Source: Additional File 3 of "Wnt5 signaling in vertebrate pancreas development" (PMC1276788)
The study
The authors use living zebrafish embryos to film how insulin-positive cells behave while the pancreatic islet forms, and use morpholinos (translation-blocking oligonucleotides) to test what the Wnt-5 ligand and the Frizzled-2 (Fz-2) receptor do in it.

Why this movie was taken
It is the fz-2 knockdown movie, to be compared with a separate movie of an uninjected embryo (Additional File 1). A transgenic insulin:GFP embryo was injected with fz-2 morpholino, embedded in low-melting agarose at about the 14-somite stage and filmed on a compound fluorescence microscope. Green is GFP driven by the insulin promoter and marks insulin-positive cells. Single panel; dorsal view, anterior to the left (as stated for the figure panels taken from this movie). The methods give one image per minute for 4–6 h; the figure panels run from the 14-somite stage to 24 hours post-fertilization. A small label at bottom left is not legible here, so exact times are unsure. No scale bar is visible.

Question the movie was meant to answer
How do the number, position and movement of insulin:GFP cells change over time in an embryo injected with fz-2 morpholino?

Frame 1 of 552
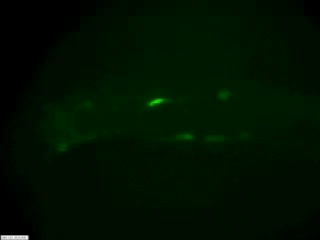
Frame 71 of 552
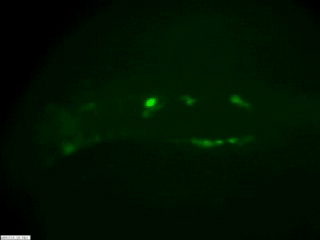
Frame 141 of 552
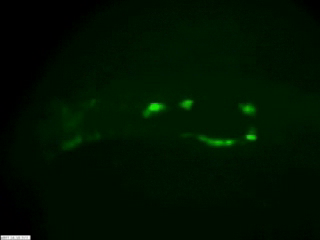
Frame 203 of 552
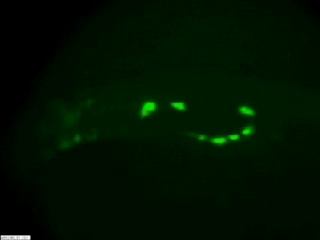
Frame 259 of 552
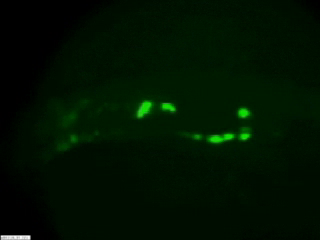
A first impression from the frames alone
Tailward-moving β-cells on both sides halt in register at one body-axis level. Seen: at frame 1 the posterior first-row source lies well headward of the faint most posterior opposite-row source. It moves tailward faster than the head signal, then plateaus around frames 111-141 at nearly the same axial level as its opposite-row counterpart. The second opposite-row source also moves back, reaches the faint posterior source around frames 79-111 and stops there. The two sides then stay almost level while the whole array drifts headward. Inference: the posterior cells may have reached a normal stopping position rather than lost migration. That would confine the defect to anterior cells and argue against a general loss of backward motility. The faint early posterior source could mark or even provide the stop.

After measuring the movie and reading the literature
Some insulin cells still crawl tailward, then stall
In one zebrafish embryo depleted of a Wnt receptor, four of seven tracked insulin-cell sources still moved tailward and then stalled at several different levels, so there was no single common stopping line.

Somite-referenced tracks, the test this claim needs, cannot be made from this movie: no somites are visible. The substitute tests went against the strong form. The tailward-moving sources stall at about 153, 166-169 and 181 px behind an anterior autofluorescent patch, not at one level. And two sources starting level in opposite rows part company: L1 gains 30 px tailward by frame 203 while U2 loses 8. So neither one common stopping line nor an anterior-only defect is supported.

What is seen is narrower. Of seven tracked sources, four move tailward relative to the patch over their early tracks, two move headward and one faint posterior source is nearly static. The posterior upper source and the trailing posterior lower source travel side by side and stay within a few pixels of each other to frame 259. They began almost level, so the register is kept rather than produced by a stop. About 9 of the upper source's 24 px is shared drift. The first reader's timings are wrong: the upper source does not slow at 111-141, nor does the lower pair stop at 79-111. In the camera frame both turn at about 141-158, as the shared drift reverses, and after 259 the pair retreats. A codec edge trims the rim near frame 150.

Is 181 px the normal level? The uninjected islet ends 173 px behind one patch but 160 behind the other. The patch is unidentified, two anterior signals disagree after frame 158, and the morphant cells began nearer the goal. I give a normal stop about 30%. In the uninjected movie a faint posterior source is also approached, but keeps moving, so a faint-cell stop is unsupported.

The paper reports normal speed with random direction and near-zero mean progress, and Fig. 1P already shows some posterior-going tracks. Panels 1I-N mirror the movie although labelled anterior-left. Fixed embryos vary: the larger cluster is posterior in Fig. 5B but anterior in Figs 2F and 3E. The nearest other paper opened, on hdac1, shows stray anterior clusters without tracks in the passages read.

Conclusion: in one embryo, four of seven sources keep tailward movement (about 65% that this is movement relative to neighbours). Stretching is the main rival. Cause, the part played by Fz-2, and whether side or starting position decides are untested. Somite-referenced tracks in several morphants would settle it.

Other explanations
1. Tissue stretching or axis extension without active migration. FOR: sources separate along the axis. AGAINST: the trailing lower source gains about 25 px on the faint source behind it, and L1 and U2 part from the same level; in the paper's two-colour WT embryo neighbours keep their places. A one-sided body bend could still contribute. About 20%.

2. Stage or embryo drift alone. FOR: patch and yolk edge share about +9 px, and the stall begins as the shared drift reverses (frames 141-158). AGAINST: 14-24 px survive subtraction in 4 of 7 sources and 2 of 7 go the other way. As a full account of the movement about 8%; as part of the camera-frame turning point, likely.

3. Side or local neighbourhood, not A-P position, sets who goes back. FOR: lower row 3 of 4, upper 1 of 3; L1 v U2. AGAINST: U3, in the upper row, goes back. Small numbers, one embryo. Not excluded; it competes with the A-P reading rather than with retained movement.

4. The faint posterior source is a stop or anchor. FOR: the trailing source joins it and slows; a faint rear extension or cell is also seen on the upper side. AGAINST: the joined pair moves on about 7 px, L1 and the third source stall without reaching it, and the WT faint source keeps moving (0.064 px/frame). About 5%.

5. Codec clipping at x=256. FOR: intensity step. AGAINST: peaks lie ahead of it and the match holds at 159-259. About 3%.

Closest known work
NEAREST: PMC1276788 (source, opened), same embryo. It already states that morphant cells move at normal speed in mixed directions, and Fig. 1P already contains posterior-going tracks. Left as new: the count by source (4 of 7 tailward), the left-right level match of the posterior pair, the stalls at several levels, and the mirroring of Fig. 1I-N.

PMC3710974 (opened, passages): hdac1 mutants, main islet plus ectopic anterior insulin groups at 24 hpf. Similar end pattern; different gene, no tracks in the passages read, migration v mis-specification left open.

PMC3639276 (opened, passages): sfrp5 overexpression, uncoalesced insulin groups at 3 dpf, compared with Wnt5 knockdown. No time-lapse of this step in the passages read.

PMC5450312 (opened, passages): planar cell polarity in early zebrafish endoderm; no islet result among the hits.

PMC5818004 and PMC7546031 (opened, passages): protrusion-led coalescence of later secondary islet cells; different stage.

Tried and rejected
- One shared stopping level: rejected; movers stall at about 153, 166-169 and 181 px.
- Defect confined to anterior cells: not supported; L1 and U2 start level and diverge, and in Figs 2F and 3E the larger cluster is anterior.
- Upper plateau at 111-141 and lower stop at 79-111: rejected.
- Permanent halt: rejected; the pair retreats after about frame 259.
- Faint source as stop: not supported.
- Mirrored panels as cause of the 'random' result: not supported; Fig. 1P fits the unmirrored movie better.
- Yolk outline or patch as a rigid ruler for the whole movie: rejected; they diverge, and two anterior signals disagree after 158.
- My earlier statement that the anterior cells carry most of the defect: withdrawn.
- Absolute um/min comparison: not made; figure T labels, frame counts and stated duration do not agree.

